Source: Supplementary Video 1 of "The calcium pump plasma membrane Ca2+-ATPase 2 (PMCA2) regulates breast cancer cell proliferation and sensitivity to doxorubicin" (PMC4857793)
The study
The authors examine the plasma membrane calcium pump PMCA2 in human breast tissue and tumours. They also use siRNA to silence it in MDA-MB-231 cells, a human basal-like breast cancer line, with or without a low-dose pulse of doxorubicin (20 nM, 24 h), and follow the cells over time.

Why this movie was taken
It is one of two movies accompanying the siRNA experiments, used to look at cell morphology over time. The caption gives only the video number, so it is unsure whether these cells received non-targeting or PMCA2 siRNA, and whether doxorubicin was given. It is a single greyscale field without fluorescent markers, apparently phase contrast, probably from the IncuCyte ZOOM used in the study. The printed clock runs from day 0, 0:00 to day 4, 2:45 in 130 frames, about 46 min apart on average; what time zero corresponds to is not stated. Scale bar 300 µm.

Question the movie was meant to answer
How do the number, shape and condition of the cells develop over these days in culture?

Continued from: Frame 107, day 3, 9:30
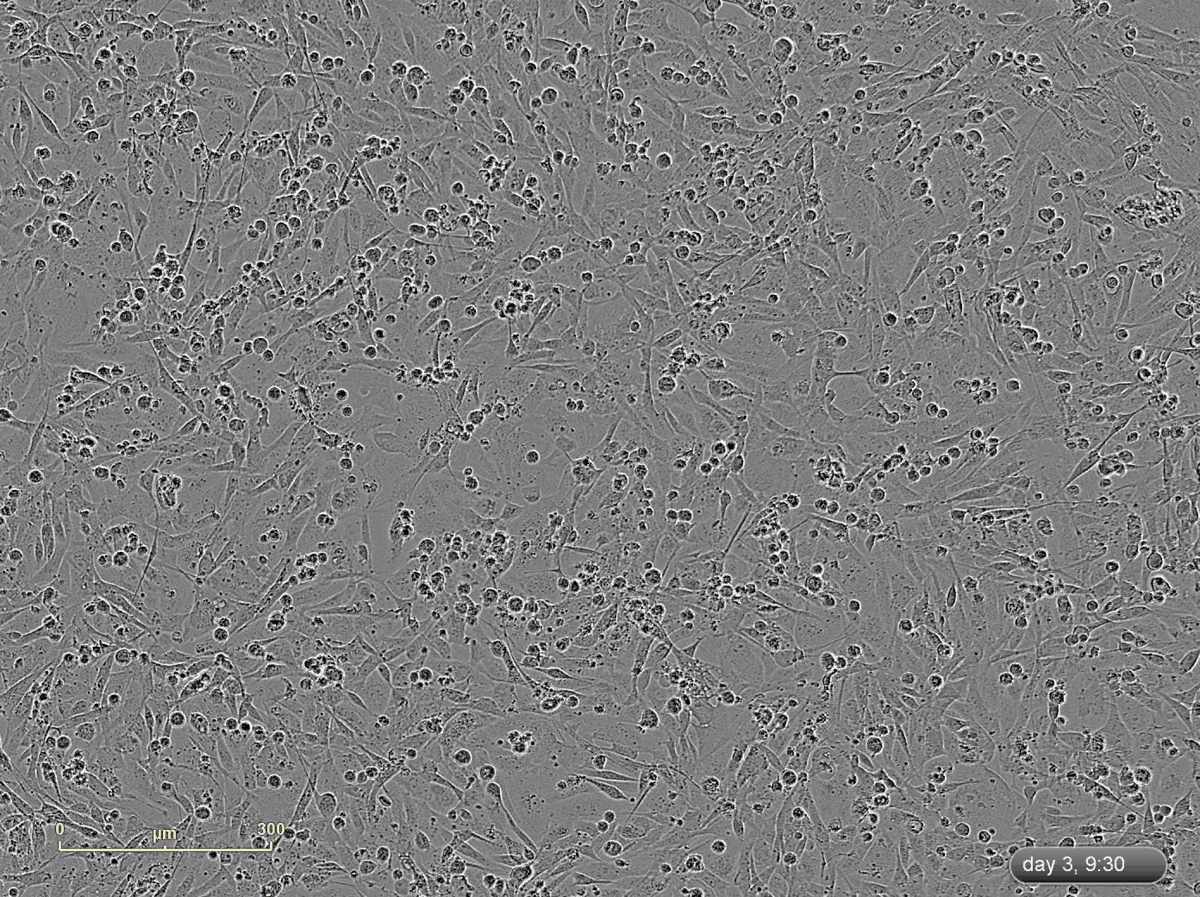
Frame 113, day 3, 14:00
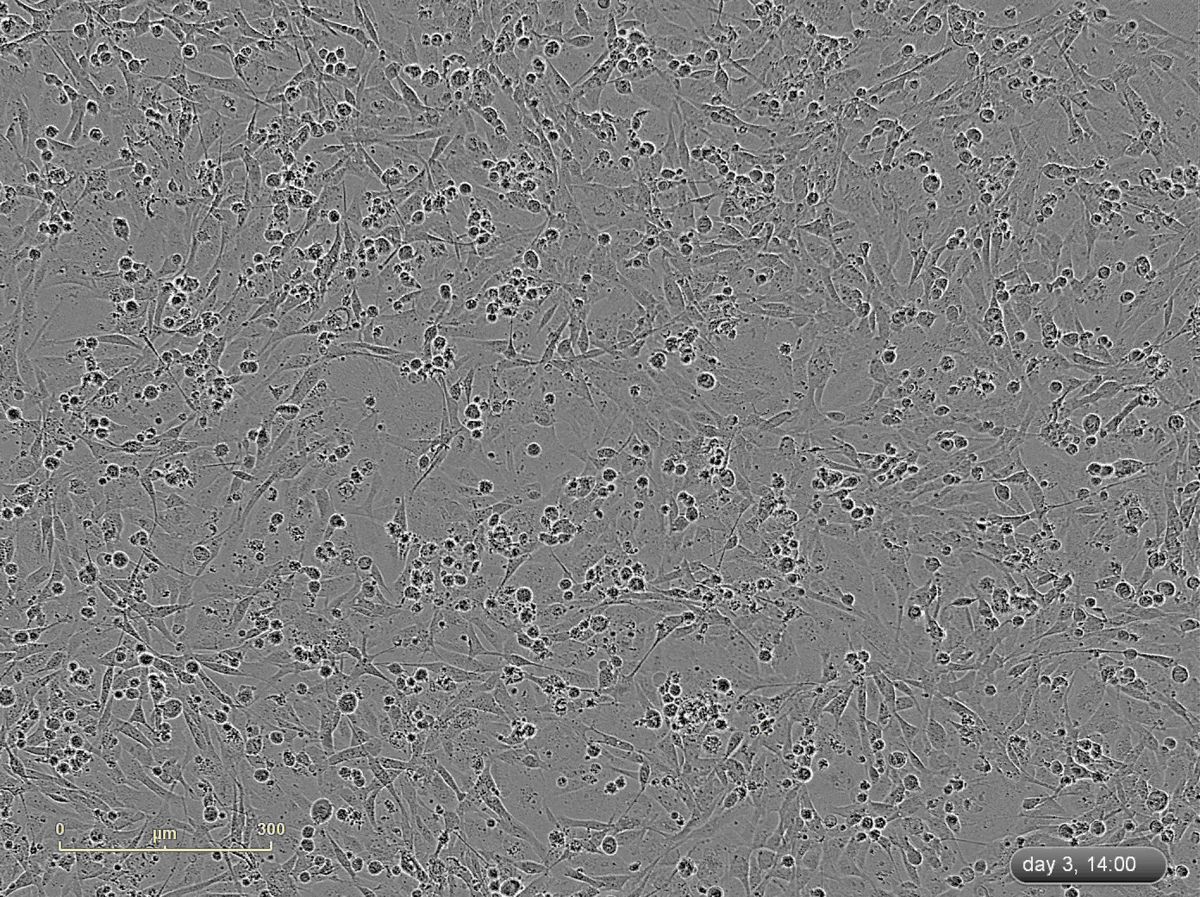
The confluent population is still turning over, with dying cells shedding fragments among motile survivors. In the left half, a granular oval below the smooth patch's left side contracts into a tight, knobbly cluster by 10:15, then loosens by 14:00 into a duller group. Shrinkage followed by breakdown fits apoptosis with late loss of membrane integrity, though a pile of cells coming apart could look similar.

In the lower centre, a coarse cluster stands out by 11:45 and persists to the end, so probably holds dead cells or trapped debris. The coarse patch by the right edge is no longer evident, which makes settled, movable debris likelier than I implied.

On the smooth patch, one rounded cell stays put throughout, too long for normal mitosis, while a nearby branched cell becomes a slender spindle with a long process by 11:45. Adherent cells can thus still remodel their cytoskeleton beside failing neighbours, and no clear hole opens.

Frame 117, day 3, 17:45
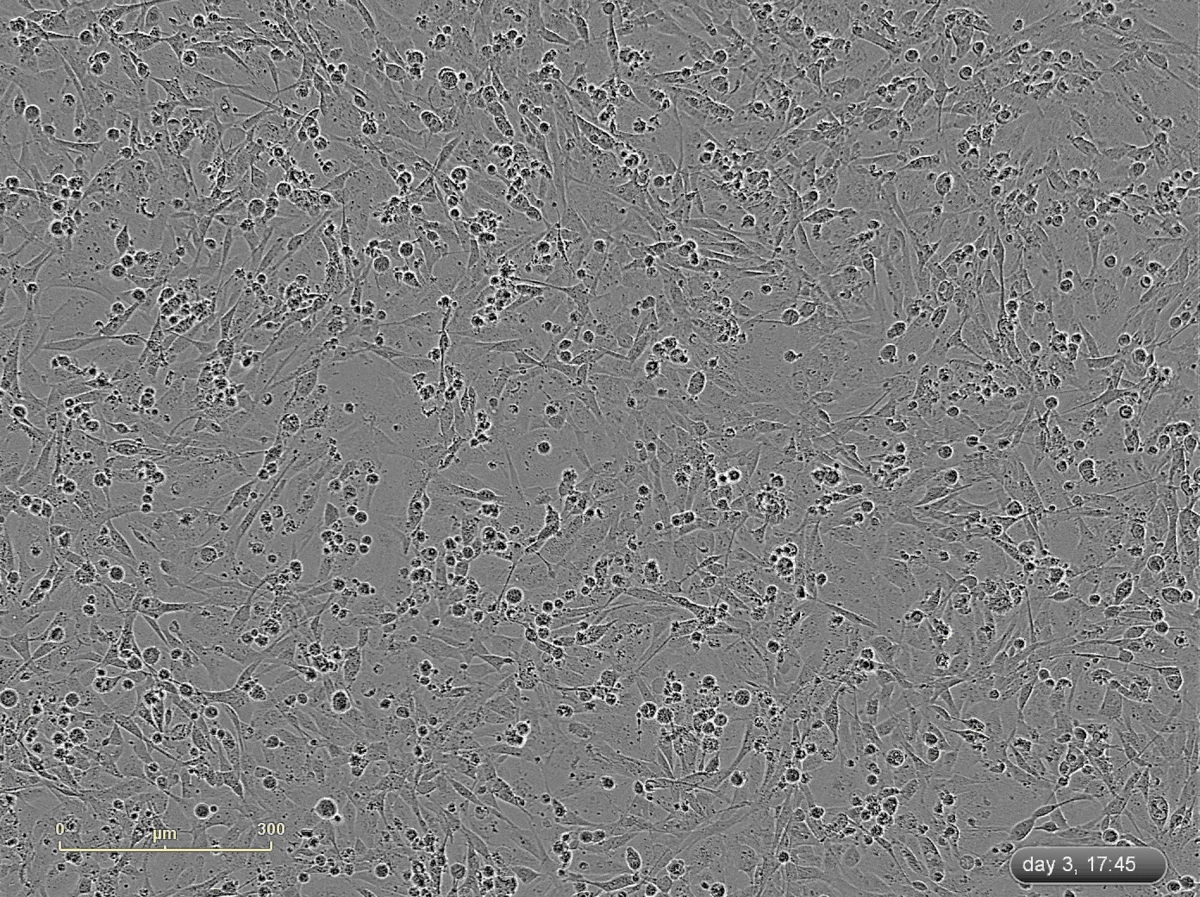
The confluent population keeps turning over, and rounded cells gather and break apart faster than the layer as a whole changes. In the left half, above the smooth patch, loosely grouped rounded cells draw together from 14:45 and form a tight, knobbly mass by 17:00 that persists at 17:45. Blebbing or fragmentation may contribute, but similar groups have come apart before, so piling of weakly attached cells remains possible.

Below it, a large granular body about 45 µm across keeps a clear outline until 15:30, appears smaller by 17:00 and gives way to a short column of round bodies by 17:45. Shrinkage and fragmentation fit apoptosis, although neighbours moving in could form the column.

In the lower centre, the coarse cluster now shows several distinct rounded cells among its granules, so dead cells or debris alone no longer explain it. One rounded cell on the smooth patch still persists, while spindles keep rearranging around it, showing that adhesion and motility survive nearby.

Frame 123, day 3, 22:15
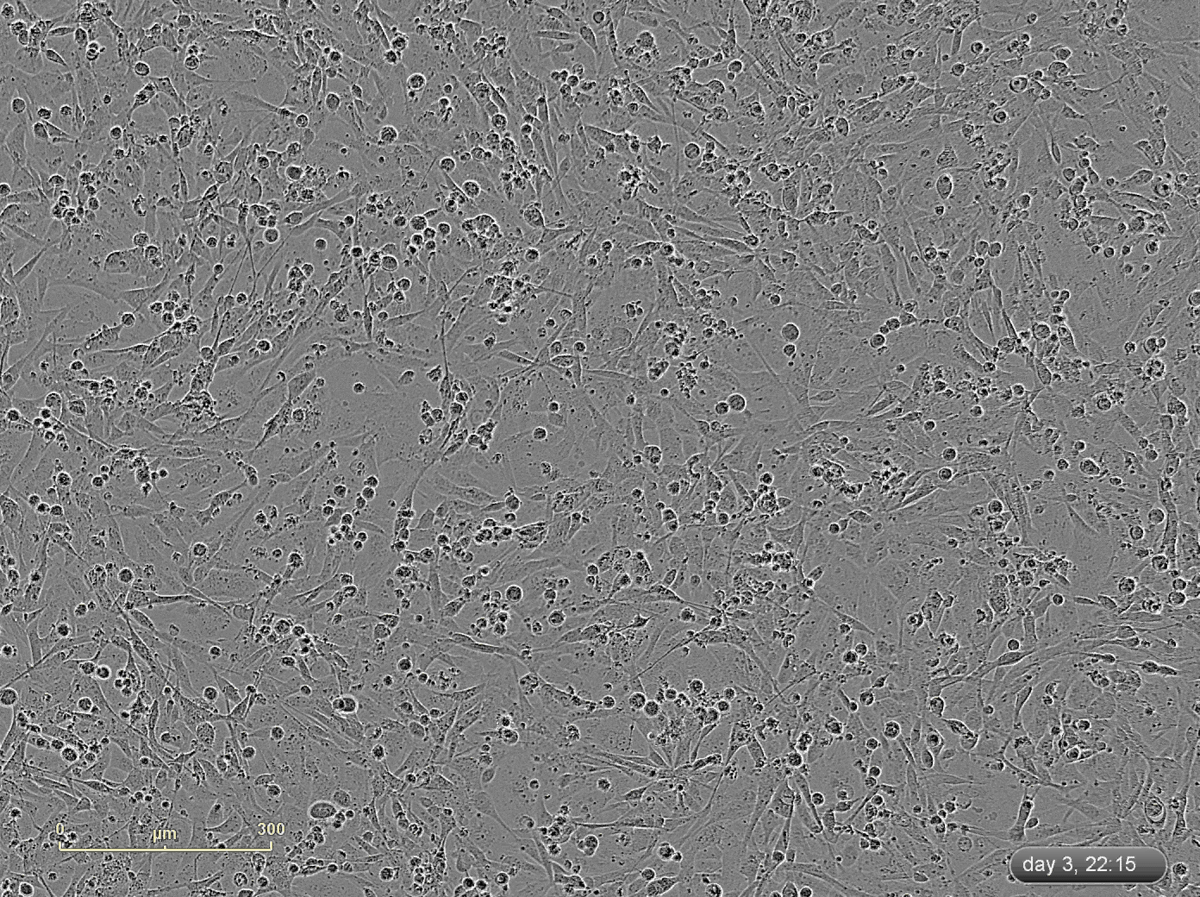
The confluent population is still turning over without tipping into collapse, and its rounded cells again gather and separate rather than all breaking down. Single rounded cells have become somewhat fewer than in the small hours of this day, so losses, respreading or incorporation into clumps now probably outpace new rounding. In the left half, the tight, knobbly mass above the smooth patch starts to resolve into separate round bodies by 19:15 and is a smaller, looser group from 20:00. Piling of weakly attached cells now explains it better than the blebbing I suggested, though some of the bodies may still be fragments. Directly above it, another group becomes a compact, granular mass by 18:30 and hardly moves through 22:15, too long for mitosis.

The short column of round bodies lower down stays near its site and becomes a ragged, granular cluster, as expected of remains breaking down in place.

At the smooth patch, a spindle keeps a long, thin process that it reshapes from frame to frame, so actin remodelling and adhesion persist beside these failing cells. The single rounded cell there also remains, which rules out a normal mitosis.

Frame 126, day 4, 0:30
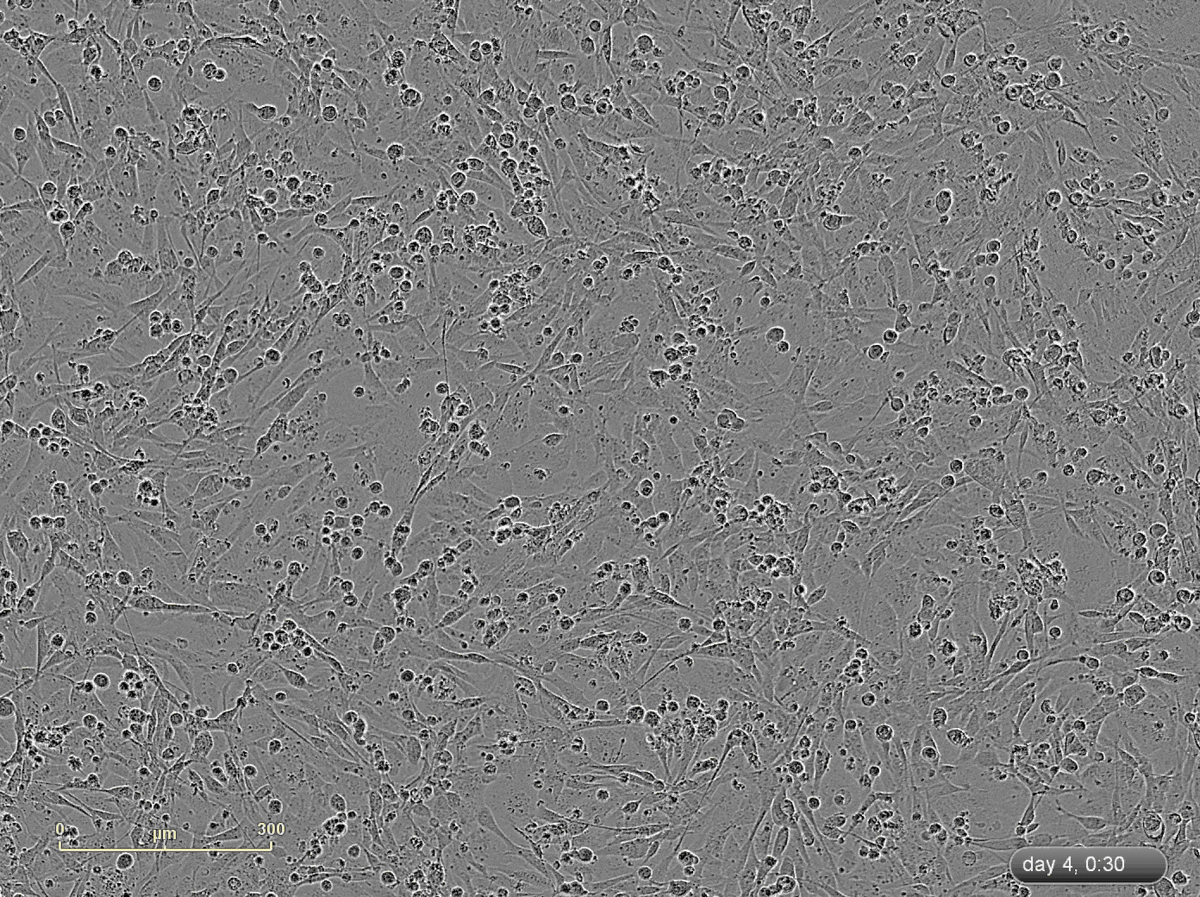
The confluent population shows little net change, with breakdown continuing at single sites while surviving cells hold the layer together. In the left half, up and to the left of the smooth patch, a large outlined spread cell about 50 µm long keeps its oval shape until 23:00, with a rounded neighbour against it. By 23:45 a knobbly group of round bodies occupies the site and remains at 0:30. Contraction and blebbing of the large cell in apoptosis would explain this, though neighbours piling onto it could look similar.

Lower down, near the left edge, loose round bodies draw into a tight clump by 23:00 and stay together, again with an open fate. The compact, granular mass above the smooth patch now resolves into more distinct bodies, so aggregation there is also partly reversible.

On the patch, the spindle stays anchored by its long process. The single rounded cell, round since the early hours, now changes state: it shifts about 20 µm, loses its refractile edge from 23:00 and by 0:30 is a dull, granular oval some 22 µm long. It has either begun to respread or lost membrane integrity; which one cannot be told without a viability dye.

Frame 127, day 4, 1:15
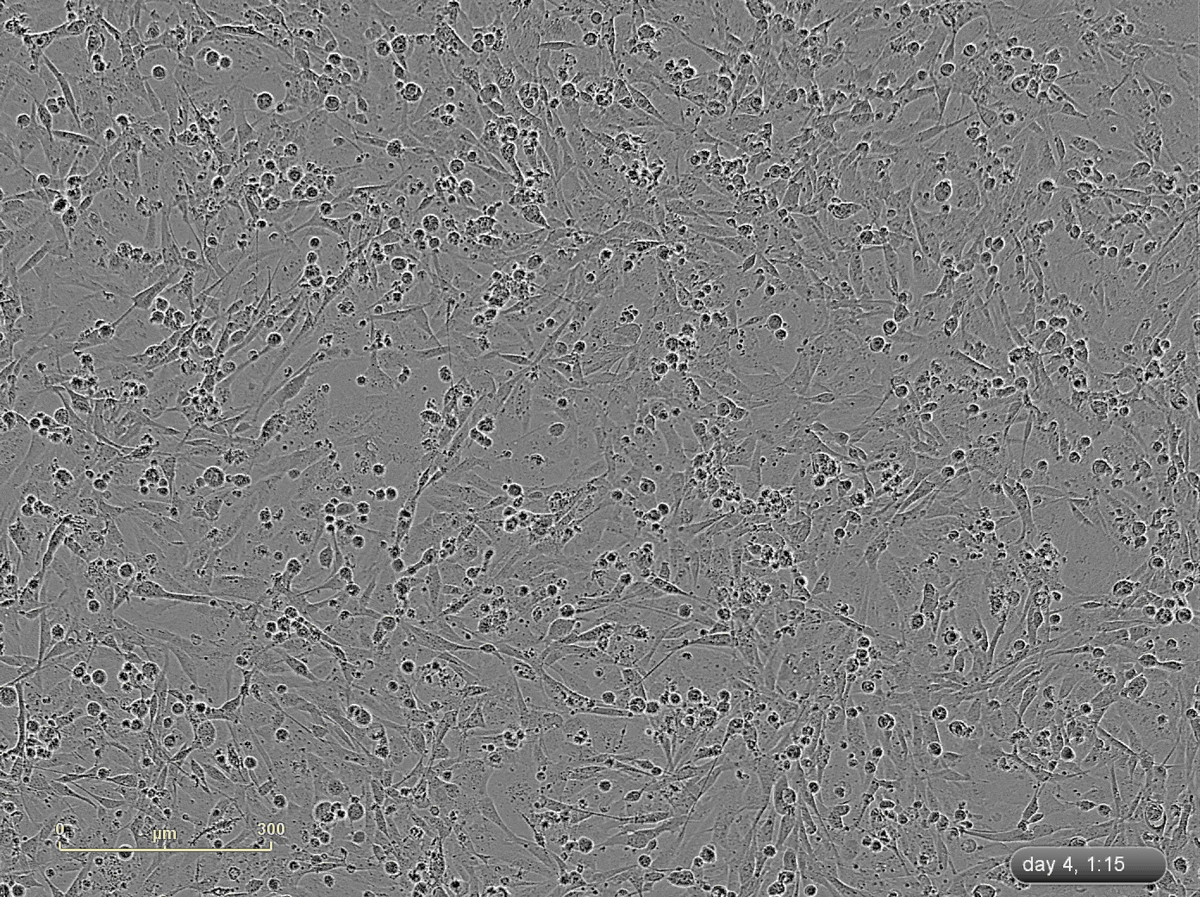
The confluent population is still turning over, and over these 45 minutes the clearest change is in large cells losing their spread shape. Below and to the left of the smooth patch, an oval, granular spread cell about 40 µm long becomes a refractile sphere roughly 30 µm across. It has probably released much of its adhesion and contracted its actomyosin cortex. Its size and speed would fit an unusually large, perhaps polyploid, cell entering mitosis, but also rounding before death; only its later fate could separate these. At the left edge, another outlined spread cell becomes ragged and granular, either breaking down or flattening again.

A branched cell just below that one contracts into a thicker spindle with a frayed front, so motile cells still remodel their cytoskeleton. The tight clumps near the left edge and above the smooth lower-left gap stay together without clear fragmentation. The formerly round cell on the patch stays a dull, granular oval without its bright edge, so its change of state was not momentary. Allowing for the whole-field shift, cover and debris hardly change.

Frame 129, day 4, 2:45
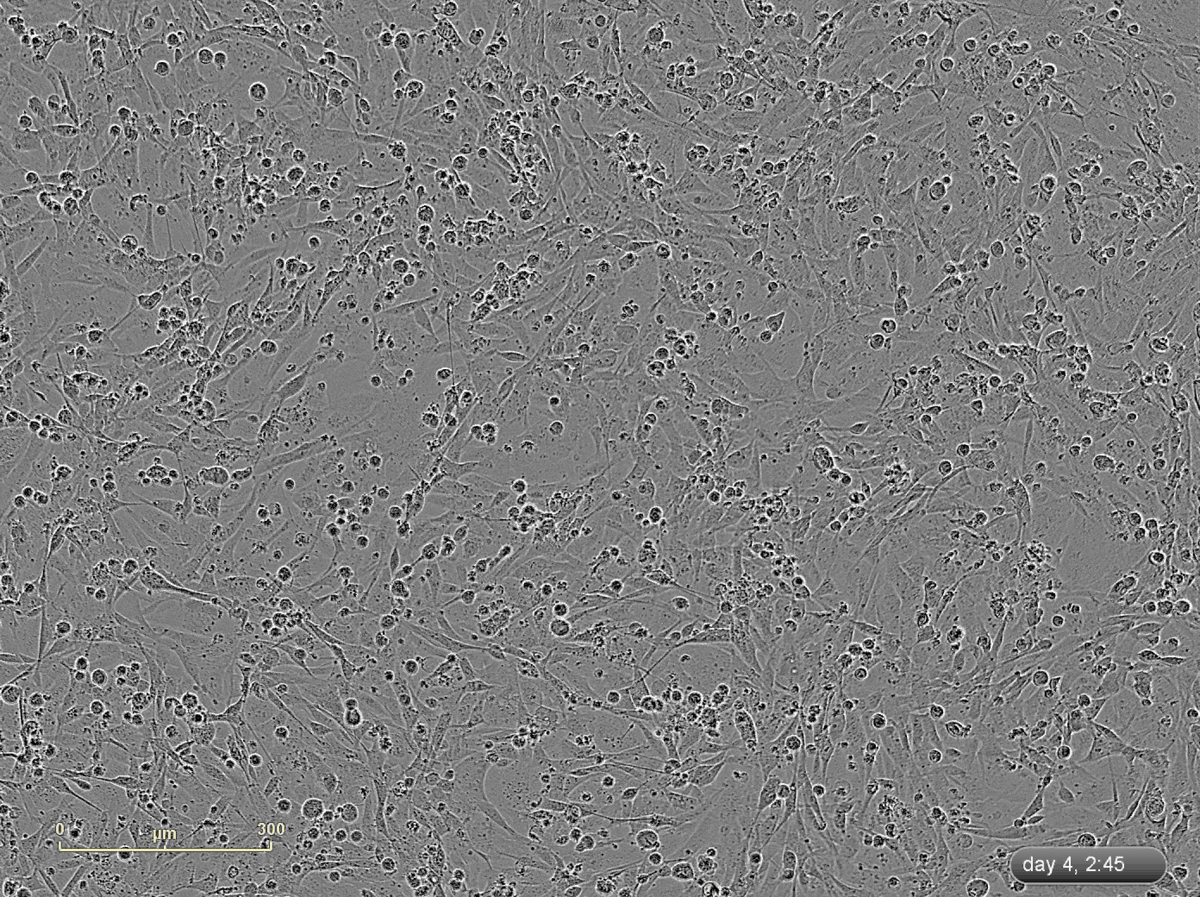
The confluent population is still turning over as the movie ends, with its newly rounded large cell still unresolved. Below and to the left of the smooth patch, that cell is still a sphere at 2:00, then by 2:45 is a granular oval about 40 µm long that keeps its strong refractile edge. It is therefore still rounded up rather than flat. Elongation before cleavage, a neighbour pressed against it, or the start of respreading could each give this shape, and the movie stops before its fate is clear. Beside it, a ragged cluster resolves into a granular body flanked by smaller round ones, either a dying cell with its fragments or a pile.

Farther up, a branched cell draws its body into a compact, refractile oval but keeps a thin tail, consistent with actomyosin contraction while one adhesion holds. The formerly round cell on the patch remains a dull, granular body, neither clearly spread nor clearly fragmented.

Over four days, the cells filled the substrate, then accumulated rounded cells until early on day 3. Isolated rounded cells later became fewer, while clumps and debris remained and cover held. Crowding, nutrient depletion or treatment could underlie this; without a control, the movie cannot assign it to PMCA2 or doxorubicin.

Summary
MDA-MB-231 cells behave as loosely connected individuals: actin protrusions and contractile tails move them, mitosis adds cells, and death removes them. At day 0, 0:00 they were attached and subconfluent; compact cells became slender spindles within about 3 h, probably through renewed spreading. Migration and probably division then filled the substrate, reaching near confluence by day 1, 2:00 and confluence by day 2, 1:15.

The cells did not then go quiet. Isolated rounded cells roughly doubled from about 190 per field late on day 0 to about 380 early on day 3, then fell to about 300 by the end. At day 2, 2:00 one was replaced by a touching pair, as cytokinesis would produce, while another collapsed into fragments, probably by apoptosis. Blebbed clusters and fine granules were widespread by day 3, 14:00. Some rounded groups stayed together for hours, but others separated, so rounding did not always mean death. Spindles still moved and thin, spread cells kept the substrate covered to day 4, 2:45.

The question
The movie answers this partly. Number clearly rises between day 0, 0:00 and day 2, 2:00; afterwards, overlap and debris prevent a reliable count, so a plateau is only probable. Shape shifts from separate spindles and polygons to a crowded mixture of spindles, thin, spread cells and many rounded cells, with the rounded share highest around day 2 to 3. The sharp jump in refractile cells at day 2, 1:15 is a focus change. Condition probably worsens, since fragments and knobbly clusters are much commoner at day 3, 14:00 and day 4, 2:45 than at day 0, yet no collapse follows. Without a death marker, viability is unmeasured. The companion movie starts sparser, stays patchier and keeps its rounded cells near 200 to 250, but the density difference alone could explain that. Without treatment identity or a matched control, nothing here can be assigned to PMCA2 silencing, doxorubicin, crowding or nutrient depletion.

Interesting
First, rounded cells gathered into tight clumps that sometimes separated again (day 2, 17:45 to 18:30). They could be weakly adherent survivors rather than dying cells. I am moderately sure of the reversal, less of the cause. Live imaging with a nuclear label, a caspase-3/7 reporter and a membrane-impermeant dye, plus replating of the rounded cells, would test this.

Second, unusually large cells rounded and stayed round. One flat cell became a sphere by day 1, 13:15, held it for nearly seven hours, then changed shape without visibly dividing; another rounded at day 4, 1:15 and was unresolved at the end. Polyploidy, mitotic arrest or slippage, or senescence are possible. In other work a 24 h, 100 nM doxorubicin pulse makes this line polyploid and senescent [PMC7504443], but that does not identify the treatment here. Faster imaging with labelled histone, DNA content and senescence-associated β-galactosidase staining would help.

Third, debris built up while the layer stayed closed, and one round body sat inside a vacuole of another cell from day 2, 2:00 to at least 8:00. Survivors probably spread into vacated space, and some neighbours may engulf cells or remains too slowly to keep up. I am fairly sure of the accumulation, moderately sure of that one cell-in-cell figure, unsure how common engulfment is. Feeding pH-sensitive-dye-labelled apoptotic cells to the culture and tracking membrane-labelled survivors would test both ideas.

